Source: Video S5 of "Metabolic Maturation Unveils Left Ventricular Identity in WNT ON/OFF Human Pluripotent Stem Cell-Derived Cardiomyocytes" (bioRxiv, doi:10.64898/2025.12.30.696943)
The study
The authors turn human pluripotent stem cells into heart muscle cells in flat culture by switching WNT signalling on and then off with small molecules, enrich them with lactate, and test what a metabolic maturation medium does to them and which heart-chamber type they are.

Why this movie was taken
It shows the treated condition at day 38 of differentiation; a companion movie (Video S4) shows day 38 cells kept in control medium (RPMI/B27 with insulin). From day 24 the treated cells received low-glucose medium with fatty acids, dexamethasone, T3 hormone and a PPAR-alpha agonist for 9 days, then basal medium without those three additions for 5 days. The maturation experiments used cells made with 12 µM CHIR99021. The line is probably the FN2.1 hiPSC line, but this is not stated for the movie. It is a single panel of unlabelled cells in greyscale transmitted light; there are no fluorescent markers. Frame interval, playback speed and scale are not given, and no clock or scale bar is visible in the frames supplied.

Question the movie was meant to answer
What do cells in this condition look like, how are they arranged, and what movement, if any, do they show?

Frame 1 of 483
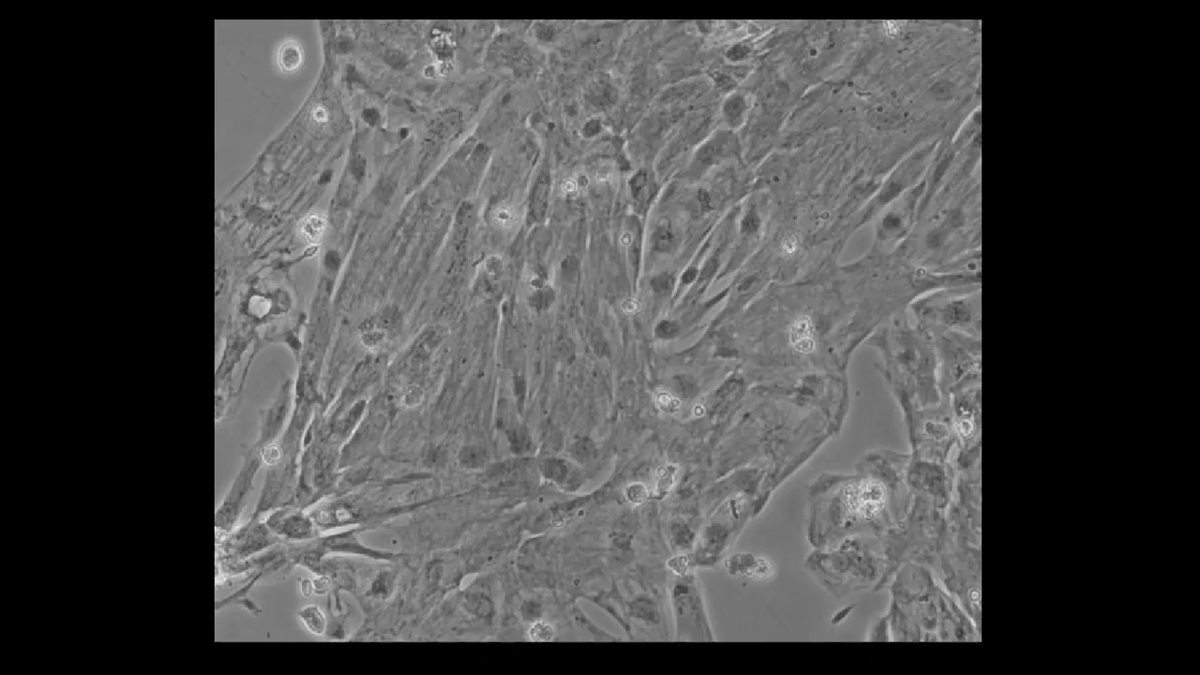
These human stem-cell-derived heart muscle cells have settled into a broad, thin sheet, with neighbours spread flat against each other and stretched along shared axes. Fine parallel lines run lengthwise through many of the cells, most clearly in the centre-left of the sheet. They are probably bundles of myofibrils, though stress fibres could look similar and no sarcomere striping is resolved. The alignment changes direction between patches, so force would be directed locally rather than along one axis. Darker, granular regions mark nuclei and the organelle-rich cytoplasm around them. Smooth, inward-curving edges border the cell-free gaps, as expected of a sheet under tension. The bright round bodies are probably dead or detaching cells and debris; some spread cells may be non-myocytes.

In such cardiomyocytes generally, spontaneous depolarisation admits calcium, which triggers further release from internal stores and lets myosin pull on actin; gap junctions pass the excitation between neighbours. Fatty acids and PPAR-alpha activation favour oxidative metabolism, while T3 and dexamethasone promote structural and calcium-handling maturation. The movie asks how the cells look and move five days after those hormones and the agonist were withdrawn. One frame cannot show whether they beat, or whether the treatment caused this architecture.

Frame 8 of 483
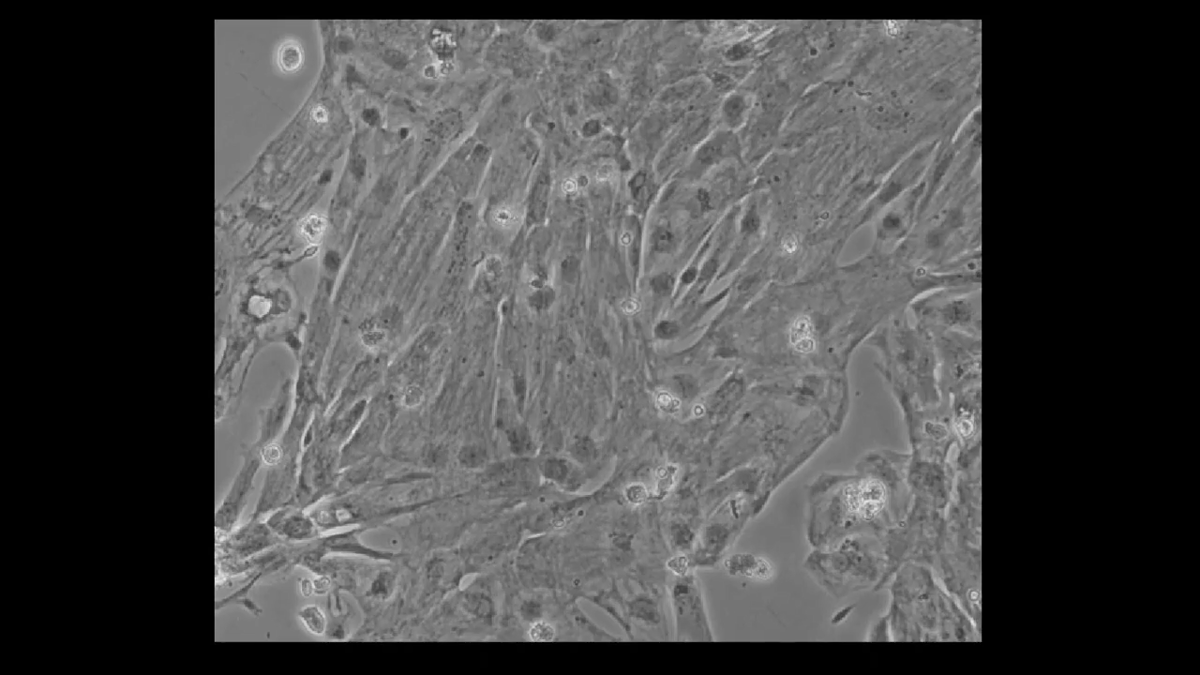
The sheet appears to be finishing a contraction that began before the movie opened, and is relaxing. In the central aligned patch, the two ends move slightly toward each other along the fibres, by about a twentieth of a nuclear width, and slow almost to a stop by the current frame. The slender bundles that converge beyond the slits move back toward this patch, and the strip of cells across the large gap swings out over the first few frames and then starts to return. Neighbouring regions therefore move in different directions, which rules out stage drift or simple refocusing.

Motion that fades everywhere at once fits the end of a beat: calcium is pumped back into stores, cross-bridges detach, and elastic recoil and neighbours restore the cells' resting positions. No onset has been seen yet, so the rhythm is unknown. The gap margins barely move, and no cell is migrating.

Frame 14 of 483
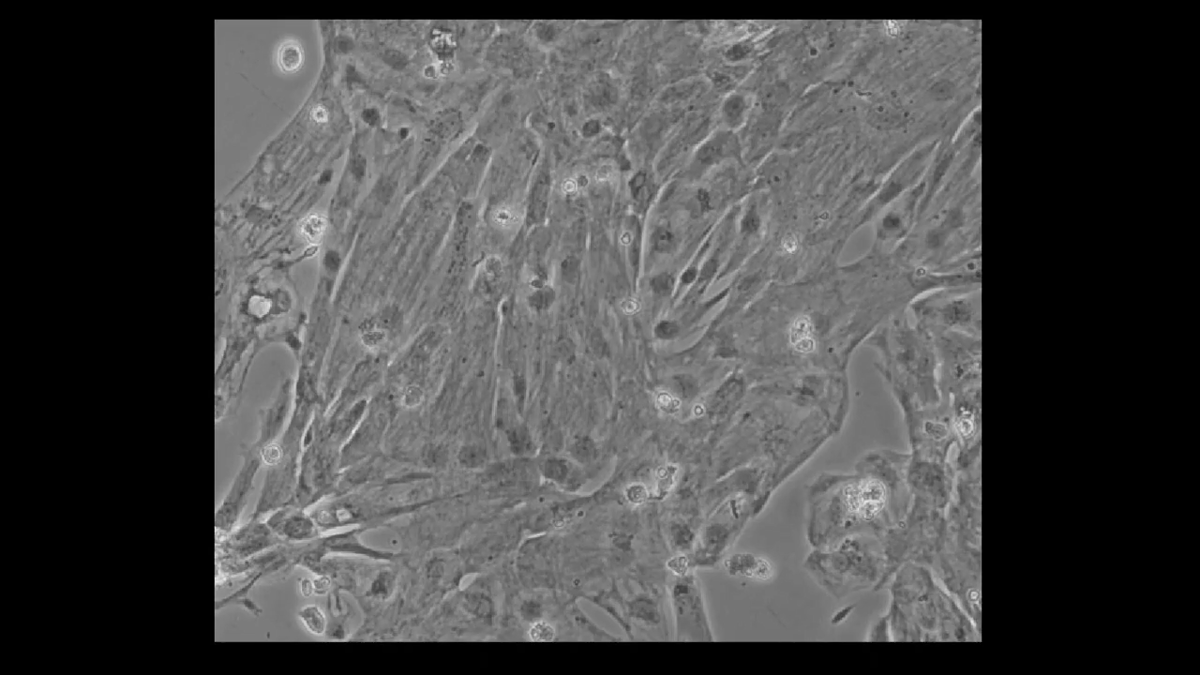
The sheet completes its relaxation and comes to rest. The aligned patch is already still, but the strip of cells across the large gap takes until about the current frame to settle back, so different groups of cells finish relaxing at different times. After that, nuclei, fibres and attached round bodies hold their places throughout the field.

This is probably the diastolic interval, when calcium has been cleared, most cross-bridges are off, and passive tension balanced by adhesions sets each cell's length. The smooth, inward-curved gap margins remain as they were, so the cells keep a resting tension through the pause. The later recovery of the far strip could reflect slower calcium clearance in those cells or a longer pull from their neighbours; movement alone cannot separate these.

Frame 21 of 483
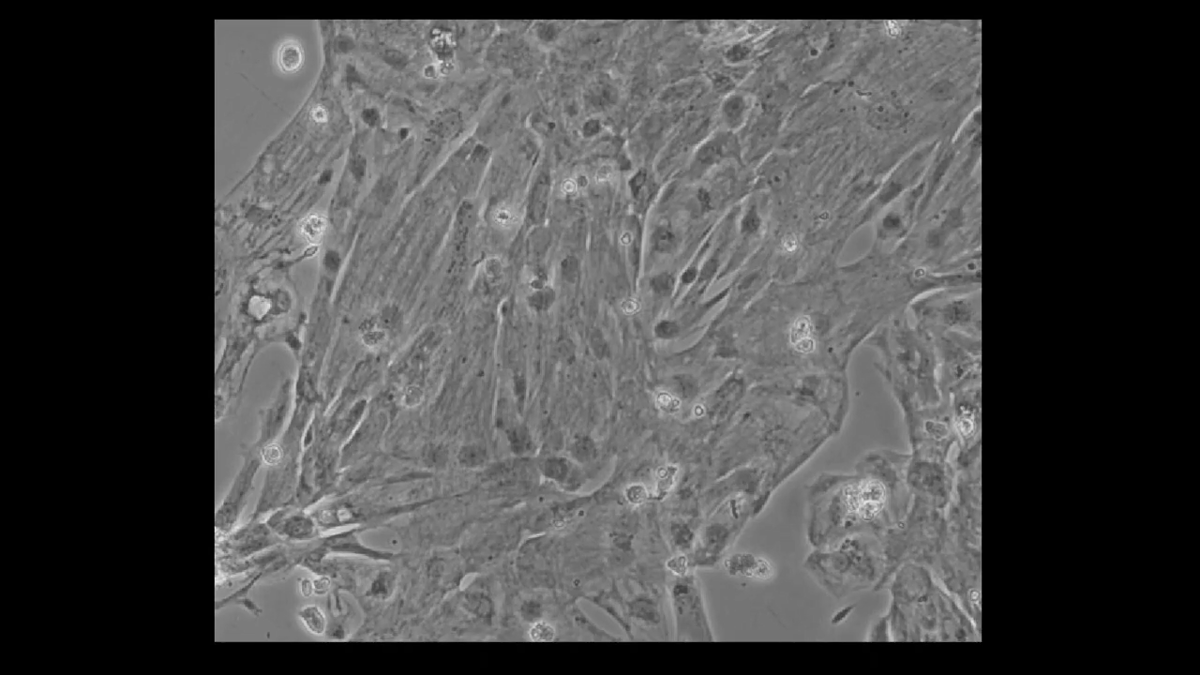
The sheet begins a contraction in the last few frames of this interval. It stays at rest until about frame 18; then the two ends of the central aligned patch are pulled toward each other along the fibres, while the middle of the patch hardly moves. That converging pattern is what active shortening should produce, and the lengthwise fibres are probably the myofibrils doing it. The strip across the large gap and the cells beyond the fan move within the same two or three frames, each in its own direction, so this is a local pull in many places and not a shift of the whole field.

Such a near-simultaneous start implies that excitation crosses the sheet quickly, probably through gap junctions, and opens calcium release in each cell. The shortening is tiny, about a twentieth of a nuclear width over a patch many nuclei long, as expected when the dish and neighbours hold the cells almost isometrically.

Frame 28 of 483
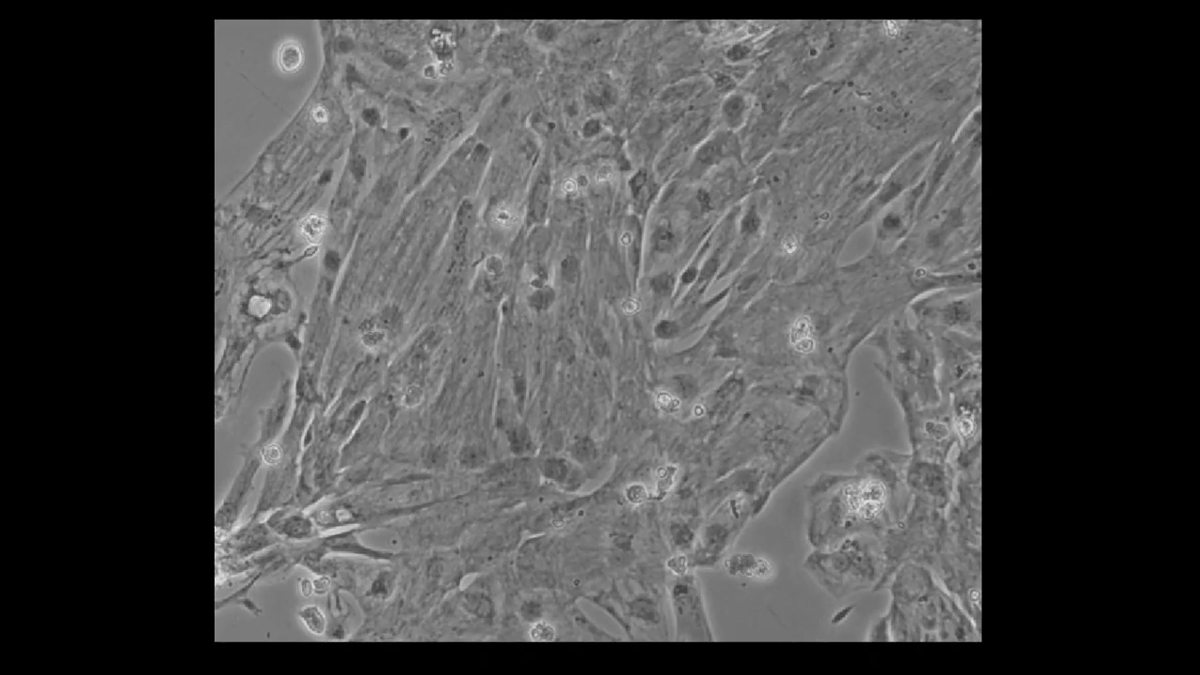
The aligned patch holds its contraction and then lets go ahead of some of its neighbours. Its two ends stay drawn together until about frame 26 and then spring apart, so that by the current frame the patch is slightly longer than it was at rest. As it lengthens, the slender bundles beyond the slits move further away from it, while the strip across the large gap is only now returning to its starting position.

Relaxation normally brings a cell back to its resting length. A patch that overshoots is most simply being stretched by neighbours that are still contracting, now that its own cross-bridges have detached. Inertia is unlikely to matter in cells this thin and well attached. The round body on the patch is carried along with the cells beneath it, so its small shift and the changing texture around it belong to the beat. Unequal contraction times would waste part of the force by stretching relaxed cells.

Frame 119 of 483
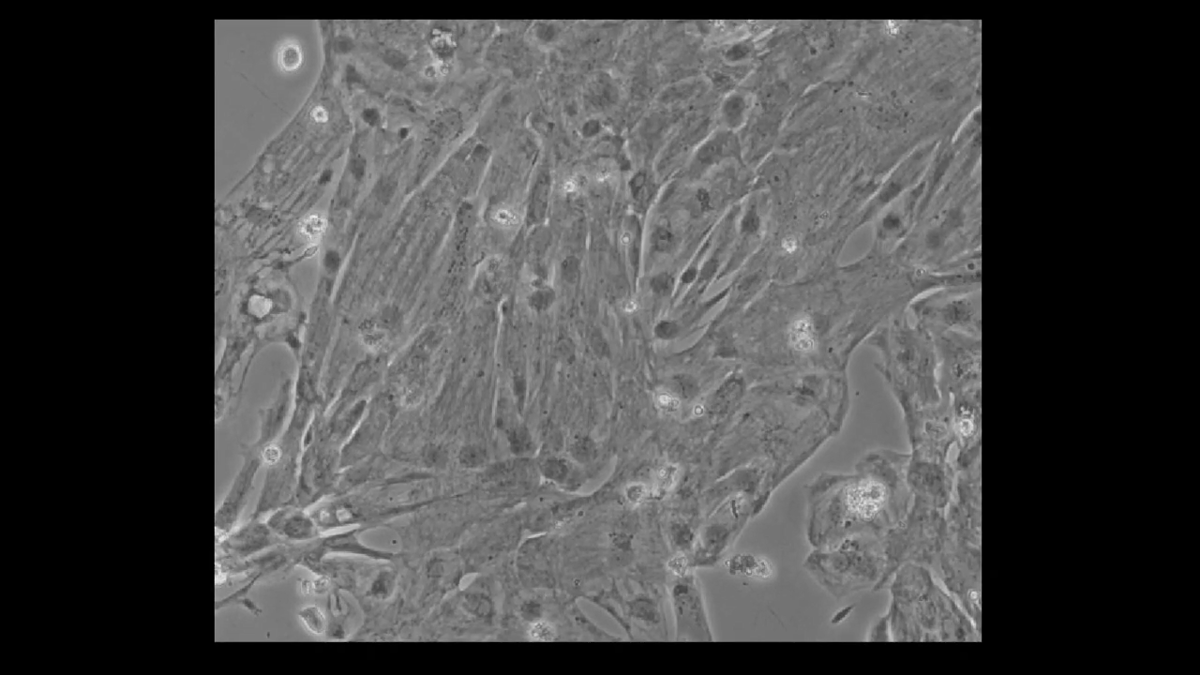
The sheet beats rhythmically. The previous contraction finishes by about frame 38, the far strip swinging out and back last, and three more start near frames 48, 73 and 102. Each repeats the same sequence: the aligned patch shortens from both ends, relaxes and is briefly stretched, while other regions follow their own paths, and about 16 frames after onset almost everything is back in place. The current frame falls in the rest between beats.

Repeats of one pattern point to a stable pacemaker, with excitation reaching the same coupled cells each time. Spontaneous beating is usual in such stem-cell-derived heart muscle cells, which keep pacemaker current and have little of the potassium current that holds adult working cells quiet (PMC10163040). The architecture does not change: margins and slits recover after every beat. A passing focus shift around frames 50-62 first sharpens and then softens the rims of the round bodies, which suggests that they sit on top of the cells; it does not account for the beats.

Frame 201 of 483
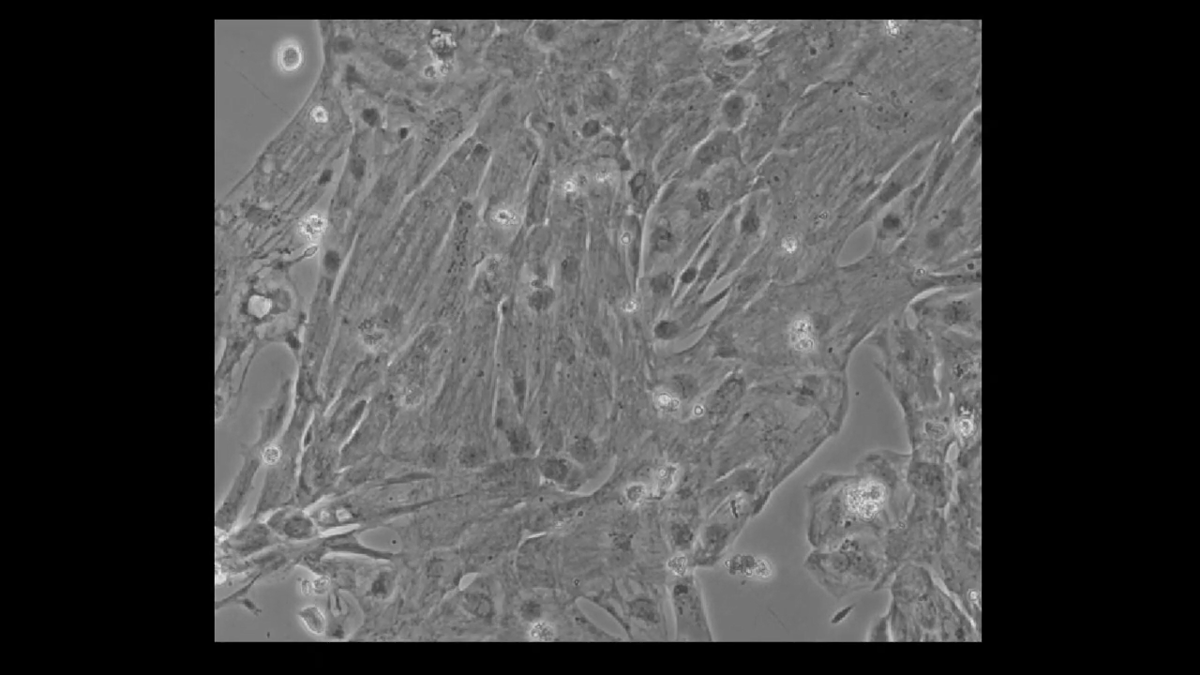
The sheet continues to beat, with contractions starting near frames 128, 156 and 183, and it is back at rest in the current frame. Most of the cells that move start within two or three frames of each other, from the central aligned patch to the strip across the large gap. The slender cells of the fan join in, shifting only slightly and returning, and the gap margin is tugged by even less.

Such synchrony across cells of different shape and orientation suggests that they are electrically coupled and share one pacemaker, because independent cells would drift out of step. No travelling front can be resolved, so where excitation starts remains unknown. The fan's weak movement has several possible causes: its myocytes may be anchored too firmly to shorten, or they may be passive cells pulled by neighbours. The margins return to the same curves after each beat, so adhesions and junctions bear the repeated load without visible remodelling.

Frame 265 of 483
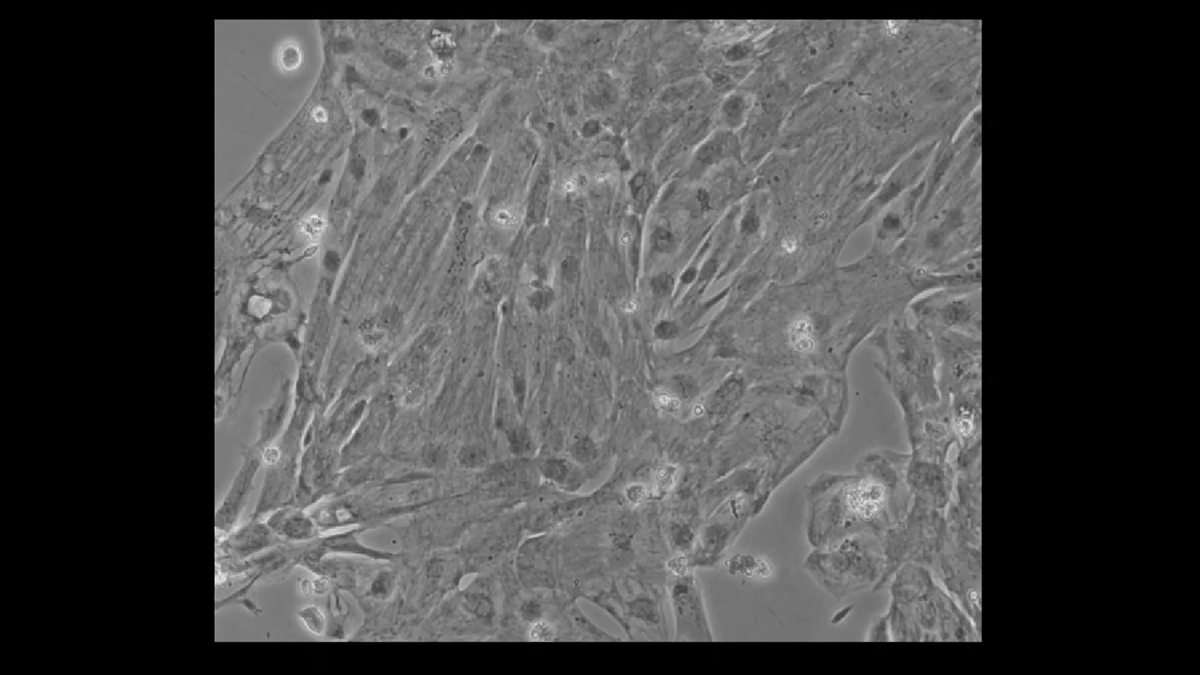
The sheet beats twice more, from about frames 214 and 241, and is resting again in the current frame. In both beats the central aligned patch shortens for roughly eight frames and then, as it relaxes, is stretched beyond its resting length while the slender bundles past the slits reach their greatest displacement. The same order of events every time argues that the cells' contraction times differ in a fixed way and that the overshoot is not random noise.

In other monolayers of these cells, one excitation crossing the sheet evoked contractions with varied delays, and an early-relaxing region was thought to be passively stretched (PMC7511828). Something similar probably happens here: one pacemaker starts all the cells, but calcium is cleared, or force lost, sooner in the patch than in its neighbours. Uneven maturity, differences in action potential length or simple differences in stiffness could each produce this.

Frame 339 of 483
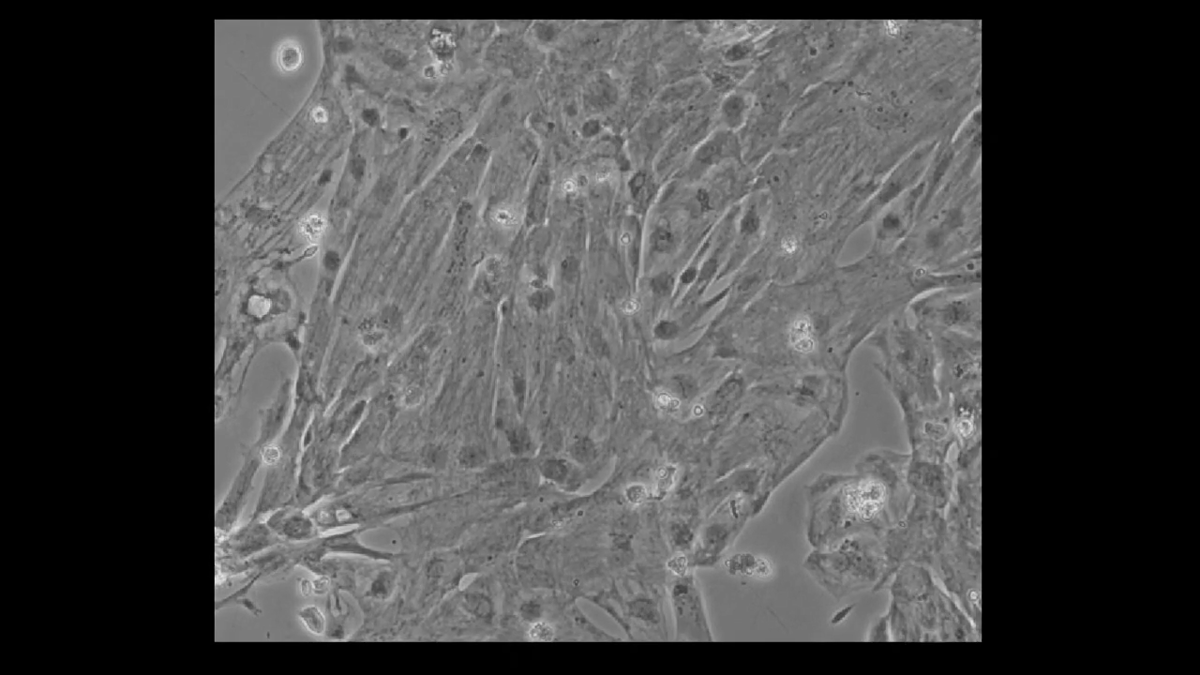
The sheet is in late relaxation of its latest beat. Contractions start near frames 269, 298 and 326; in the current frame the central aligned patch is almost back to its resting length, but the strip across the large gap is still displaced and has yet to settle. This again shows that the far strip recovers later than the patch.

The beats keep their strength and order, so the sheet shows no sign of tiring or losing its coupling over this interval. Each movement remains very small, a small fraction of a nuclear width. That is expected of myocytes pulling against a rigid dish and against neighbours, since most of the force is developed with little shortening, and it does not by itself mean that they are weak. The slits, nuclear spacing and gap margins recover after each beat, so the repeated pull does not tear or remodel the sheet.

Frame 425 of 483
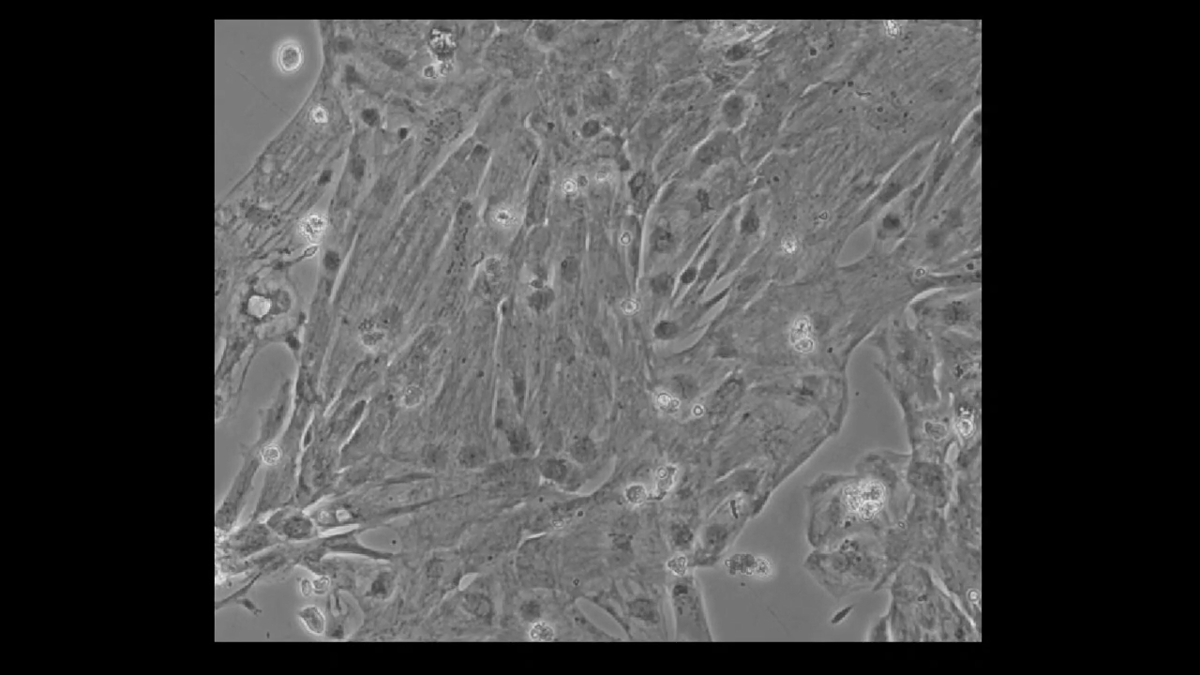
The sheet goes on beating, with contractions starting near frames 354, 379 and 408, and it rests in the current frame. Within the central aligned patch, the granular cytoplasm around the attached round body changes texture and shifts with each beat and then returns. This is the patch's own shortening and recovery: the ends of the patch converge along the fibres at the same time, and cells across the large gap move in the same beat.

Local pulls that differ in direction from patch to patch mean that myofibrils are acting along each cell's own axis. Where neighbouring patches lie at an angle, their forces partly oppose each other, which probably helps to keep the visible displacement small. The intervals vary by a few frames without a trend, as expected of a spontaneous pacemaker and unlike a fixed playback artefact. The gap margins and nuclear spacing show no lasting change.

